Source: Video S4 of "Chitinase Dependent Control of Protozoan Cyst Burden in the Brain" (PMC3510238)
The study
The authors ask how the immune system deals with the long-lived, chitin-containing cyst stage of the parasite T. gondii in mouse brain. They culture cysts with mouse macrophages and film them, with or without compounds that affect chitinase, an enzyme that acts on chitin.

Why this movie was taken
It is the untreated co-culture, with no inhibitor or added enzyme; companion movies show cysts without macrophages and other treatments. Cysts of the Me49 strain, isolated from brains of chronically infected mice, were placed in 96-well plates (50 per well) with 200,000 bone marrow-derived macrophages at 37°C, 5% CO2. Single greyscale panel; no fluorescent marker is described for this movie. The frames carry no labels, clock or scale bar; the paper describes cysts as highly spherical. Images were taken every 10 min and the caption says 14 h, but the file has 66 frames (about 11 h at that interval), so the exact span is unsure.

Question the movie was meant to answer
What do the macrophages and the cyst do over time when cultured together without treatment?

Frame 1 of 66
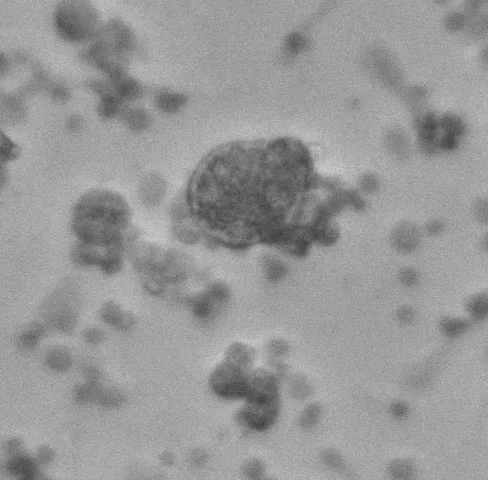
The large body at the centre is most likely the Toxoplasma cyst: it is several times wider than the surrounding cells, has a distinct double-looking rim, and its granular interior fits a dense packing of bradyzoites, the slow-growing parasite stage. In the brain these cysts sit inside host cells, usually neurons, and the glycan-rich wall beneath the parasite's vacuole membrane shelters the bradyzoites for months. Here the cyst has been taken out of the tissue, so the macrophages meet it directly. Me49 brain cysts measured elsewhere average about 40-45 µm across and are almost perfectly round (PMC7444489), far too big for one macrophage to engulf, so an attack would probably require several cells to adhere and release enzymes onto it, including chitinase acting on chitin in the wall. With nothing inhibited or added, this co-culture shows what the macrophages do by themselves.

At the start the cyst is still bounded and densely filled, with a smooth arc of wall on its free side. On the opposite side, cells or tissue remnants are already clustered against it, and a rounded lobe there could be an overlying cell or part of the cyst. The smaller bodies are rounded, single or clumped, and lie at different depths. Similar small bodies and dark clumps occur in the companion movie of cysts without macrophages, so many are probably cells carried over from the brain, perhaps red blood cells, and cannot be assumed to be macrophages. One still frame cannot show whether the contacts are active attachment or chance settling.

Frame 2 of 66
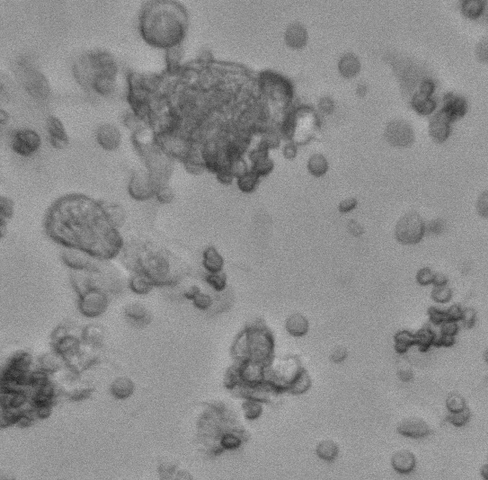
The cyst complex has moved relative to its neighbours and lost its rounded outline. The smooth double-looking rim of the first frame can no longer be traced, and the body is broader and angular, with a flattened upper edge and a drawn-out corner. Its interior is still densely granular, and no stream of bradyzoites is leaving it, so this is not evidence that the wall has opened. Adherent macrophages may be pulling on the cyst or covering its wall, but a loosely held cyst could also have rolled to show attached brain remnants, and the focal plane has clearly changed.

The clustered cells on its lower side stay attached as it moves, which favours real adhesion over chance settling. These small, dark, ring-like bodies match the clumps seen where no macrophages were added, so they are probably brain-derived cells stuck to the cyst rather than attackers. The upper lobe persists as a dark-edged cap, and a clear, vacuole-like body lies next to it, perhaps a swollen cell or bleb. Most surrounding cells are round and unspread, so any attack is probably still at the contact stage.

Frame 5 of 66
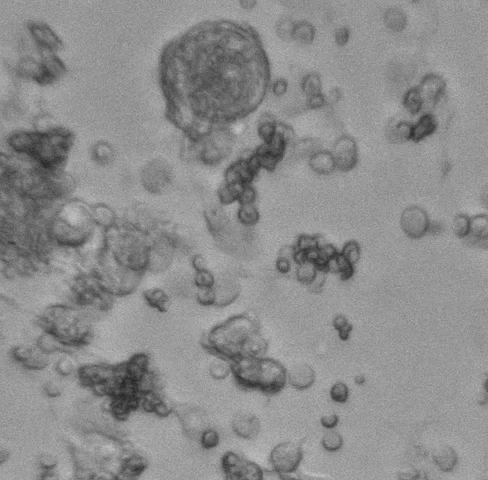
The cyst still holds together after about half an hour (if frames are 10 min apart): it is round again, with a double-looking rim and a dense bradyzoite-like interior. The angular outline I described earlier was therefore more likely a rolled view with attached material than macrophages deforming the wall. On the way back to round, a clear crescent briefly separated the granular mass from an outer envelope. That envelope might be host-cell remnant or an overlying cell, and its loss from view is not proof of wall digestion.

The cells beneath the cyst have strung out into a chain that now lies mostly beside it, holding to one another more than to the wall, so the adhesion I favoured looks weaker. Stacked chains of small, dark-ringed bodies are what red blood cells would form, which again suggests brain-derived cells. A paler tail of material remains attached. Elsewhere, a loose chain of the same small bodies has gathered into a compact clump, probably by passive drift and sticking. Faint, drawn-out cells at a different depth are better macrophage candidates, spreading on the well floor, probably a step toward crawling.

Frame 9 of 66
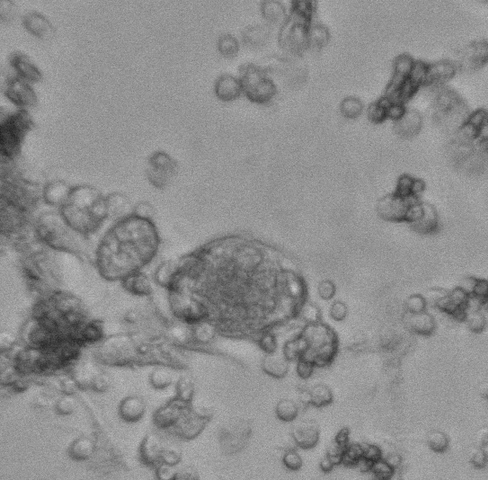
The cyst is now in among the macrophages and appears to carry flattened cells on its wall. It has travelled about two of its own diameters toward the crowded cells, while the dark clump beside them moved less than one, so this is not simply stage drift. More than half of that distance came as a single jump of about 1.3 diameters within one interval, and in the companion culture without macrophages the cyst moved only about 0.4 diameters in the whole movie. Crawling macrophages could therefore be towing it, although a sudden jump also suits rolling or fluid flow.

The envelope I noted as lost from view has returned repeatedly as a vacuole-bearing rim or flap, and now caps both ends of the cyst. Its changing shape suggests macrophages spreading over the wall, with host remnant still possible. These caps probably explain the broader outline, since the granular interior remains dense and I see no bradyzoites escaping.

The dark chain touched the cyst and then separated, so that contact was transient, as was that of a large, vacuolated-looking neighbour. Below the cyst, an elongated cell has extended a thin process, clearer evidence of spreading on the well floor.

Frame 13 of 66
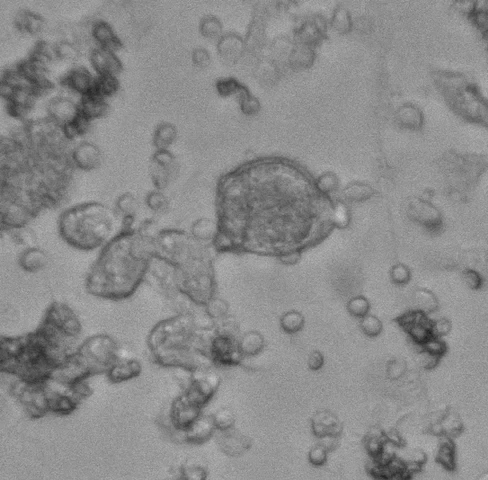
The cyst now looks wrapped by living, reshaping cells, while its parasite-filled core stays whole. The outer envelope goes from a loose crescent to a close fit, then is drawn into corners on one side and a taper on the other, around a core that stays round and granular. Such rapid remodelling favours spread macrophages over passive host remnant, and suggests that the angular outlines, including the early one I put down to rolling, belong largely to this covering. The bradyzoites show no sign of spilling out.

The large vacuolated cells beside the cyst also reshape, from oval to angular, round and then teardrop-like, and thin, sheet-like cells form changing links between them and the cyst. These cells are better macrophage candidates than the small round bodies, which change little. A dark cluster touched the cyst only briefly. The cyst finally shifted about one diameter away from the lower clump while most neighbours stayed near, so cell traction is plausible, though rolling remains possible. Wall digestion cannot be judged yet.

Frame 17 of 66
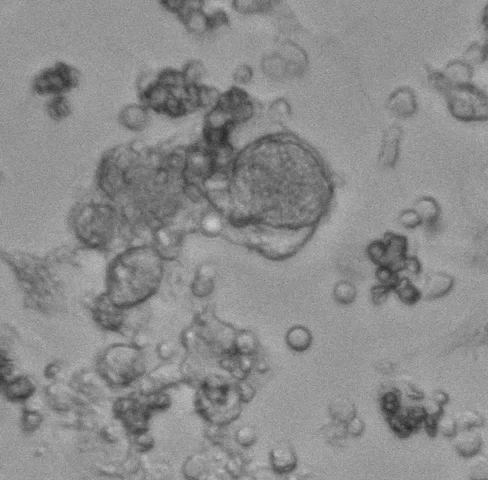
The cyst has become the meeting point of a growing cell aggregate. A large granular mass closes the gap and joins it while the cyst stays nearly in place. Most of the approach comes late, after a flap on the cyst's covering turns toward the mass and thin, sheet-like material bridges the two. That order suggests macrophages pulling on shared contacts, though drift could contribute. The mass brings along some of the dark clustered cells, which now touch the cyst's covering. With no clear rim, it may be aggregated macrophages, brain debris or a damaged second cyst.

The covering keeps remodelling: it hugs the cyst, extends toward the mass, then opens into a clear pouch on the opposite lower side, as expected of motile, spread macrophages. The core keeps a sharp border inside this pouch, which holds no granular contents, so it looks like a lifted cell margin rather than bradyzoite leakage. Contact is increasing, but the wall shows no visible breach.

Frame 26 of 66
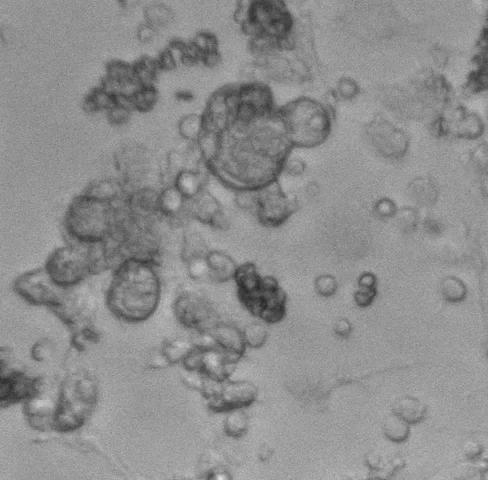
The cyst pulls free of the large granular mass but keeps a more intimate set of cells on its wall, so I overstated it as the centre of a growing aggregate. The mass separates early and then thins, with rounded cells along its edge, which fits a loose cell cluster better than a second cyst. The dark chain between them is drawn out along the cyst and splits: most is left behind as a clump, while a few dark bodies stay on the cyst's upper end and finally appear within the covering's outline. Covering macrophages may be engulfing them, although overlap in depth could look the same.

The covering tapers, rounds up, then balloons into a clear pouch; soon after, a round cell or bleb bulges from that side, and others cling below. The granular core looks somewhat smaller at the end, but overlying cells and focus could explain this. It remains bounded, without visible bradyzoite release, so wall digestion is still unproven.

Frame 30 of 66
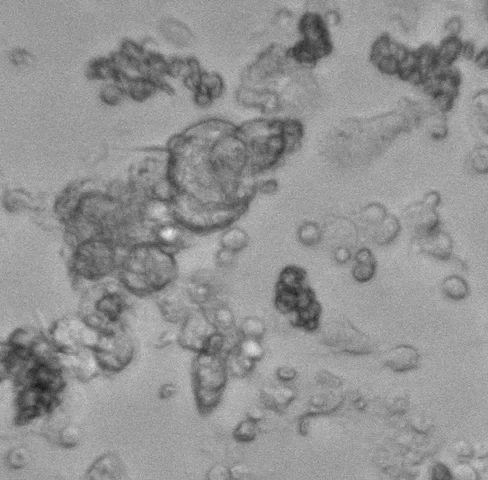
The cyst rejoins the granular mass, so their earlier separation was temporary, while the cells on its wall keep rearranging. It drifts toward the mass step by step and touches it by the end, as the mass draws in its straggling cells. This fits macrophages tugging on shared contacts, though rolling is still possible.

The round cell or bleb on the cyst's side merges into the covering's outline within one frame. The covering then forms a peak, which becomes a distinct side lobe with dark bodies inside and at its tip. That places them with a covering cell rather than the cyst, and keeps engulfment plausible but unproven.

A long, spread cell stretches close to the cyst, then shortens and broadens away from it, clear evidence of motile cells on the well floor. The core now looks less evenly granular, with a rounded outline across it and a clear crescent below. An overlying cell could explain this, as could early damage; no bradyzoites are visibly escaping.

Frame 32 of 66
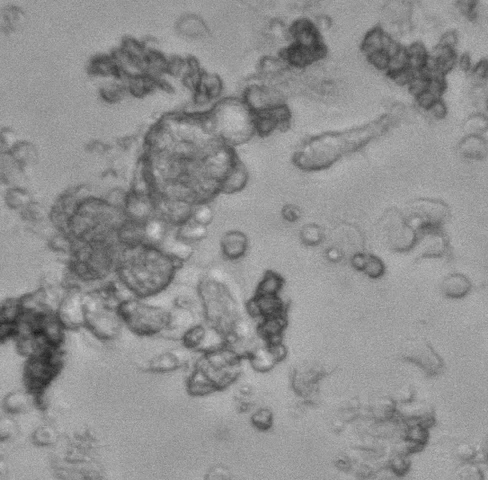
The covering cells keep remodelling around a still bounded cyst, and now end with several rounded lobes on its wall instead of one broad envelope. First the granular core appears evenly packed and sharply rimmed again, with a deep clear pouch below it, so the uneven interior I raised as possible early damage was more likely an overlying cell. The pouch then shrinks as a large clear body appears at the upper side, a smaller lobe at the flank and bright round bodies below. Covering macrophages may be retracting, blebbing or shifting their vacuoles; the lobes look too clear to be spilled bradyzoites. The core's edge ends less evenly round, which could reflect pressing cells or early deformation.

The dark bodies end outside the clear body, which weakens engulfment in favour of surface attachment. Nearby, the long, spread cell becomes slender, then advances toward the cyst with a swollen front and tapered tail, the polarised shape of a crawling macrophage.

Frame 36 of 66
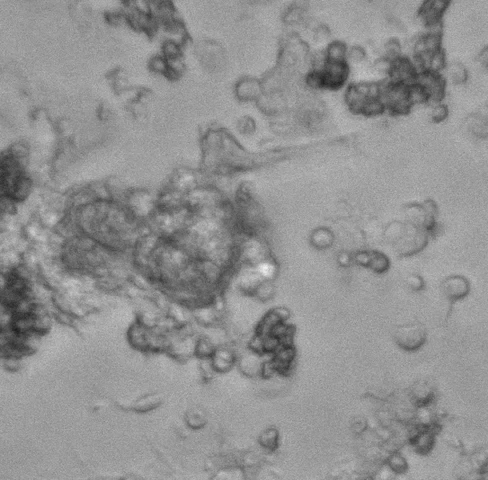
A spread, probably macrophage-like cell reaches the cyst by crawling, just as the cyst loses its complete, smooth boundary under crowding cells. The cell first becomes angular, then slender. Next, dark, flattened material lies over the cyst's upper side, with a long tail like a trailing cell process; by the end an angular cell with such a tail sits at that edge. This is the best evidence yet for active recruitment.

The cyst itself changes abruptly. It is round and sharply rimmed, with the large clear body still on top, until one frame later the clear body is gone and the rim is thin, faint and partly covered. The core then sits lower and bulges unevenly: a thick, dark edge can still be followed round its lower part, but its upper part is patchy and open to the cells above, with a dark sheet along its flank and bright bodies beside it. The oval cell from the adjoining mass has pressed in and may overlap the core. So the full circle is lost, but part of the boundary remains. Early wall failure is now more plausible, perhaps helped by macrophage chitinase, but covering cells and focus could hide an intact wall, and no bradyzoites visibly escape.

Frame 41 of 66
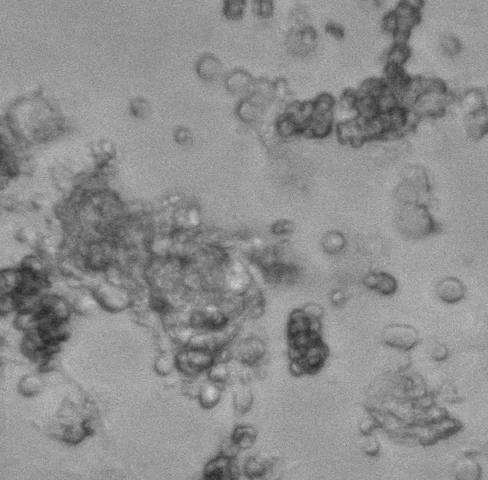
The cyst has lost its spherical form in a way that now looks lasting, making structural failure of its wall more likely than it was before. A rounded, dark-edged core is still traceable at first, then it flattens and turns patchy. Two large clear bodies swell over its upper side as the rim breaks up. The rim returns only as a partial outline tapering to a point below, and by the end the core grades into the cells around it. Macrophages have probably weakened the wall, perhaps with chitinase, while their traction distorts it. The clear bodies could be macrophage vacuoles or blebs. Overlying cells still hide much of the core, and no bradyzoites are seen leaving.

The cells beneath it gather into a tapered cluster joined to the cyst, while the compact dark clump touches this cluster and then separates. The tailed cell repeatedly rounds and spreads above the cyst, then is lost from view, so I overstated its recruitment: it was motile, but its contact was not shown to last.

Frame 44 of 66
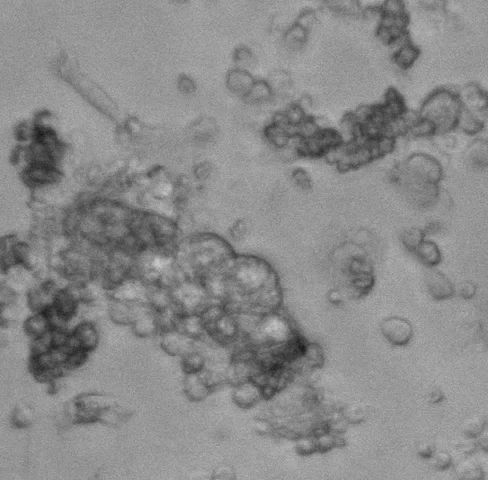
The cyst is giving way to a lobed cell cluster, which strengthens the case for structural failure. A flattened, partly rimmed oval first reappears, so the core had not fully dissolved into its neighbours as I suggested. It then breaks up from view as two smooth, domed lobes bulge along its upper side. By the end no single granular sphere is traceable, only these lobes and smaller rounded bodies, several with bright centres. They are probably swollen or vacuolated macrophages, perhaps holding cyst material, though lobes of a deformed cyst remain possible. Wall weakening by macrophage chitinase would fit, but the movie shows no enzyme action and no escaping bradyzoites.

The compact dark clump reaches the cyst's lower flank, then flattens into the cluster and stays there, unlike its earlier brief contact. The adjoining granular mass elongates under a smooth, curved edge, perhaps a spread cell covering it. Nearby, a thin, broad cell narrows into a long strap, showing that macrophages remain motile.

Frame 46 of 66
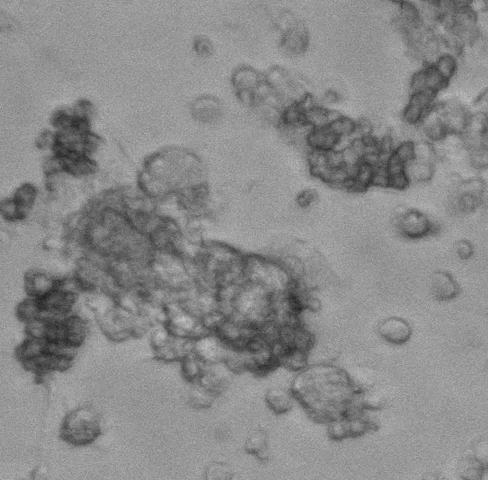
The macrophages are consolidating around what is left of the cyst, and the structure does not return to its original sphere. The two domes on its upper side first overlap, with a rounded outline visible inside the larger one, then sink into a low, angular edge. This quick reshaping fits macrophage lobes better than rigid pieces of cyst wall. The rounded outline could be a cyst remnant or an internalised body. The dark clump compacts below, then spreads along the flank around a paler centre, so its cells are probably adhering. Wall failure remains likely, but no bradyzoites can be identified leaving.

The adjoining granular mass briefly resolves into several rounded, smooth-edged cells before their borders blur again, which strengthens its reading as a cell aggregate. A large, clear cell then appears against it as the strap-shaped cell is lost from view; that cell may have rounded up, though the two cannot be linked. Below, a box-shaped cell rounds up and a thin sheet becomes a bounded oval, so the macrophages are still remodelling actively.

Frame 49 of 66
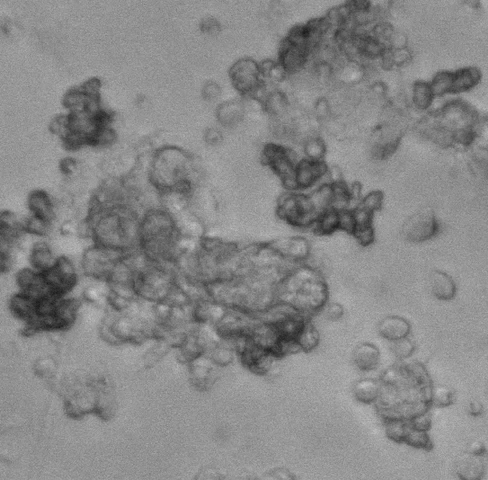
The remains of the cyst are flattening into a lobed body that the macrophages share, with no return to a sphere, which further supports lasting structural failure. The broken core first shows a smooth, curved outer edge, then becomes a pale, angular body. As it does so, the dark cells on its flank gather into a compact clump beneath it and stay attached. A round lobe then emerges at the exposed end and enlarges, with several small bodies inside. It is probably a vacuolated macrophage, perhaps digesting cyst material, but its contents cannot be identified as bradyzoites and none are seen escaping. Macrophage chitinase could have weakened the wall, though this movie cannot show the enzyme.

The adjoining mass again resolves into rounded cells, two of them sharply rimmed side by side, so it is a cell aggregate. Contacts remain selective: a large granular cell leaves the cyst's lower side and ends ringed by small round cells, while a dark cluster above splits in two and nears the remnant without clearly joining it.

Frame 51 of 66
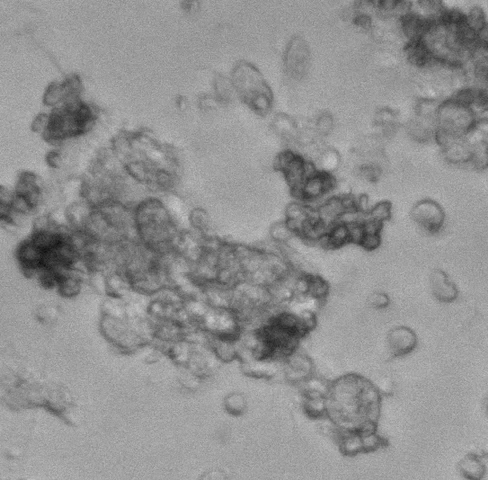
The macrophages and the cyst remnant are merging into one elongated aggregate, with no sphere or continuous cyst rim returning. The vacuolated lobe at the exposed end was short-lived: it gives way to a tapered edge with a small dark cell at its tip, and the remnant then lies as a low, granular strip running into the adjoining cells. This fits a motile macrophage protrusion better than a stable digestive compartment, so my suggestion that the lobe was digesting cyst material is weaker. The dark cells on the flank tighten into a dense knot and remain attached.

The aggregate also gains contacts. A separate dark clump reaches the far side of the adjoining mass and stays there, while a round cell on that mass becomes irregular, then is replaced by a larger granular oval. The large granular cell that had left deforms, rounds up and returns close to the cluster, its small companions bridging the gap. Traction between macrophages is likely, though drift could contribute. Wall failure remains likely, but no bradyzoites are seen escaping.

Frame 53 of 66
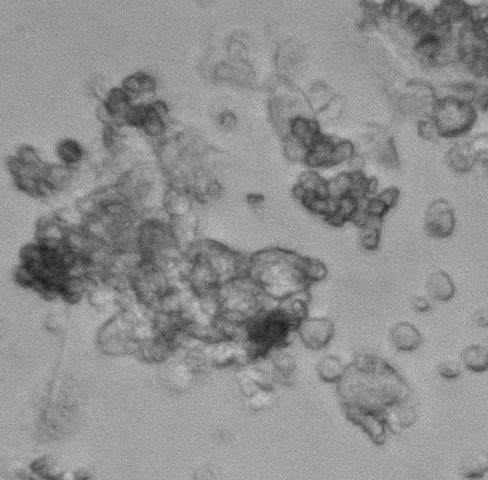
The cyst remnant is now breaking up visually into separate rounded, cell-like bodies, as if macrophages occupy much of the space where the cyst stood. The low strip first divides into two humps, then into several smooth-edged bodies, the largest a clear dome at the exposed end. These are probably swollen or vacuolated macrophages; pieces of cyst could lie inside or beneath them, but no bradyzoites can be identified. The dark knot stays attached, with a round cell now beside it.

The adjoining mass is spreading. Its upper granular lobe flattens into thin, sheet-like material that reaches the dark clump above, whose cells loosen into a string of rounded bodies, so spread macrophages probably link the two. Below, a long, thin strand runs from the mass's dark clump to a faint, spread cell. The strand was already hanging from that clump well before this cell lay there, so it is probably a process or fibre anchored in the clump, which the cell touches or merely overlaps, rather than a new process the cell has sent out.

Contacts remain uneven: the large granular cell turns angular, then broadens to an oval while its bridge to the cluster opens, so its return did not become a firm attachment.

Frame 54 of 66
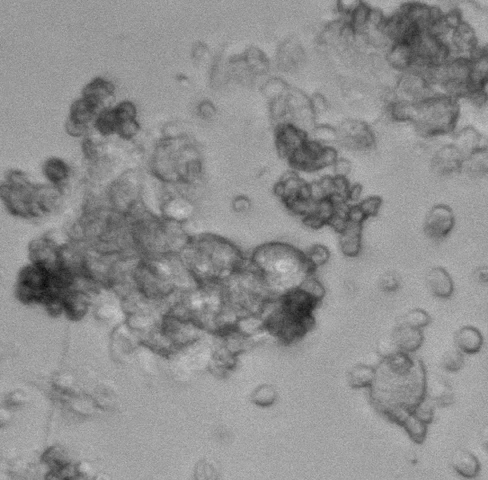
The macrophages keep the cyst remnant as a cluster of cell-like bodies, with no sphere or continuous wall re-forming. Two smooth, rimmed domes persist at its exposed end, so these lobes last at least from one frame to the next, as expected of swollen or vacuolated macrophages covering cyst material. The dark knot broadens and shifts outward below the outer dome but stays attached, and the round cell formerly beside it is no longer distinct. No bradyzoites are recognisable or seen escaping.

Above the adjoining mass, part of the diffuse, granular material I read as a spreading sheet now appears as a rounded, bordered cell, probably a macrophage that has rounded up, though focus may contribute. A pale sheet still reaches the dark clump, which has shifted outward and split into two groups.

The large granular cell moves farther from the remnant, and the small cell that bridged the gap goes with it. That bond holds better than their link to the cluster.

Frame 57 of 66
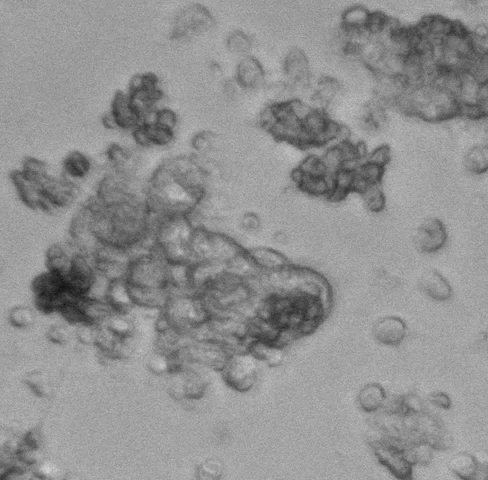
The macrophages replace the two domes at the exposed end of the cyst remnant with one smooth envelope, and the dark knot now lies within its outline. The knot first flattens along the underside, losing its compact shape within one frame, while the outer dome becomes a broad rounded end with several compartments. A clear pouch then forms under a continuous curved edge and narrows to a thin crescent around dark, granular material. A spread macrophage, or several closely joined, may be engulfing the knot, though overlap in depth remains possible. The smooth edge resembles a cyst rim, but its rapid remodelling and the shallow blister beside it fit a cell margin better. No bradyzoites are recognisable or seen escaping.

The adjoining mass spreads a granular sheet upward, then resolves into large rounded cells as a gap opens to the upper dark clump, so that link was temporary. The large granular cell moves farther away and finally looks diffuse; it may be spreading or breaking down, or simply be out of focus.

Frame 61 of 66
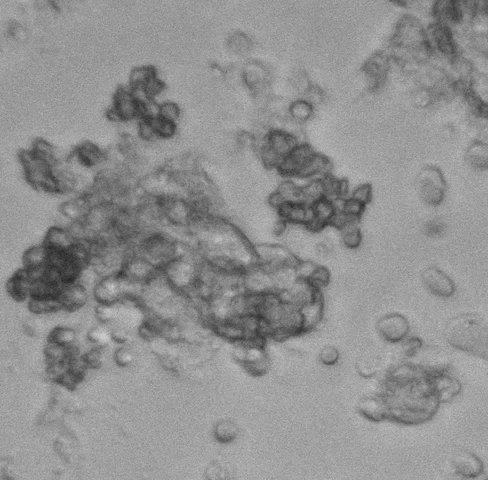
The macrophages at the cyst remnant's exposed end now rearrange the dark knot rather than keep it enclosed. The knot first compacts inside the envelope, then flattens and spreads into a network along the margin, with small bodies projecting past the edge. The smooth end becomes angular, so at least part of the knot is probably attached to the surface, which weakens the engulfment I proposed. Thin, changing sheets above it fit spread macrophage margins. No cyst sphere returns, and no bradyzoites are recognisable.

Across the adjoining mass, large rounded cells persist, then lose their borders in a granular sheet, probably by spreading, although focus may contribute. The fine strand that has hung from this mass's dark clump for hours now leads to a separate cluster below, which moves up along it until it lies close beneath the clump. The cluster may be hauling itself, or being hauled, along a cell process or fibre, some of the better evidence here for cell traction.

The distant large granular cell regains a sharp rim with small cells attached, so it was not breaking down as I had allowed.

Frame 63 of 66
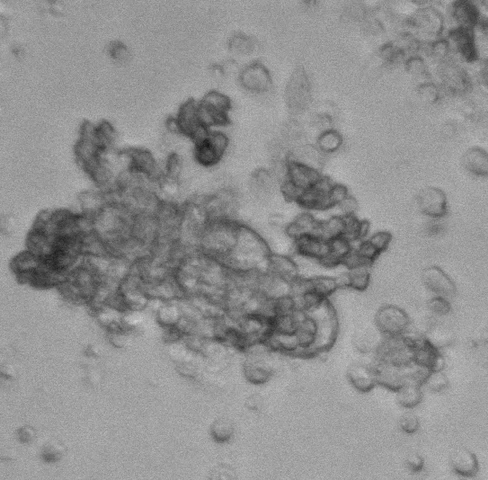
The macrophages are drawing their outlying clusters into one aggregate around the cyst remnant. The separate cluster beneath the adjoining mass's dark clump joins the mass within one frame and then loses its borders in it, following the strand seen earlier, which strengthens the case for cell traction. The dark clusters above shift sideways and inward in steps while nearby single cells hardly move; a small one ends touching the mass. At the exposed end of the remnant, a clump also moves closer, then a tapered cell process bridges to its lowest cell. A macrophage has probably reached out and attached, though one frame cannot show that it is pulling.

The dark knot first contracts, leaving a clear space under a smooth margin, then resolves into several rounded bodies behind a clear crescent. Engulfment, which I had weakened, is therefore plausible again for part of the knot, although overlap in depth remains possible. No cyst sphere returns, and the rounded bodies cannot be identified as bradyzoites.

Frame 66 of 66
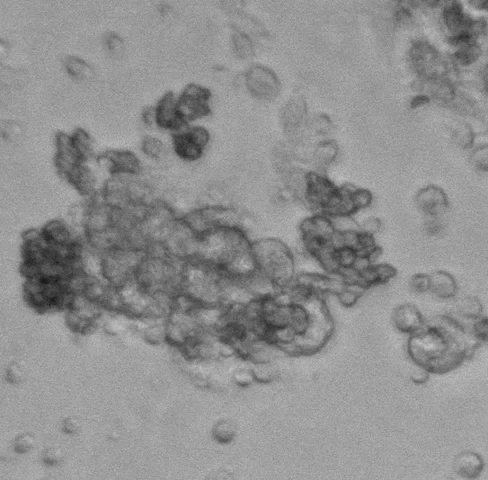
The movie ends with the macrophages occupying the cyst's former place as one lasting aggregate, and neither the sphere nor a continuous wall returns. Lasting structural failure is the best reading; macrophage chitinase could have helped, but this movie shows neither the enzyme nor any bradyzoites leaving.

At the remnant's exposed end, the dark rounded bodies stay behind a smooth margin and clear crescent in every frame of this interval, which strengthens engulfment over chance overlap. These bodies derive from the dark clump that joined the cyst's flank hours earlier. Clumps like it occur in cultures without macrophages, so the enclosed bodies are probably brain-derived cells, perhaps red blood cells, rather than pieces of cyst. The tapered process stays joined to the neighbouring clump, but the clump comes no closer, so the bond is adhesive without clear pulling. Beside it, a small lobe swells into a large round one, probably a bulging macrophage.

I overstated the gathering of outlying clusters: the small one that had touched the mass is gone from that edge, and the upper dark cluster stays apart. The mass's own dark clump compacts and pivots while attached. The distant large cell rounds up around a bright, vacuole-like compartment.

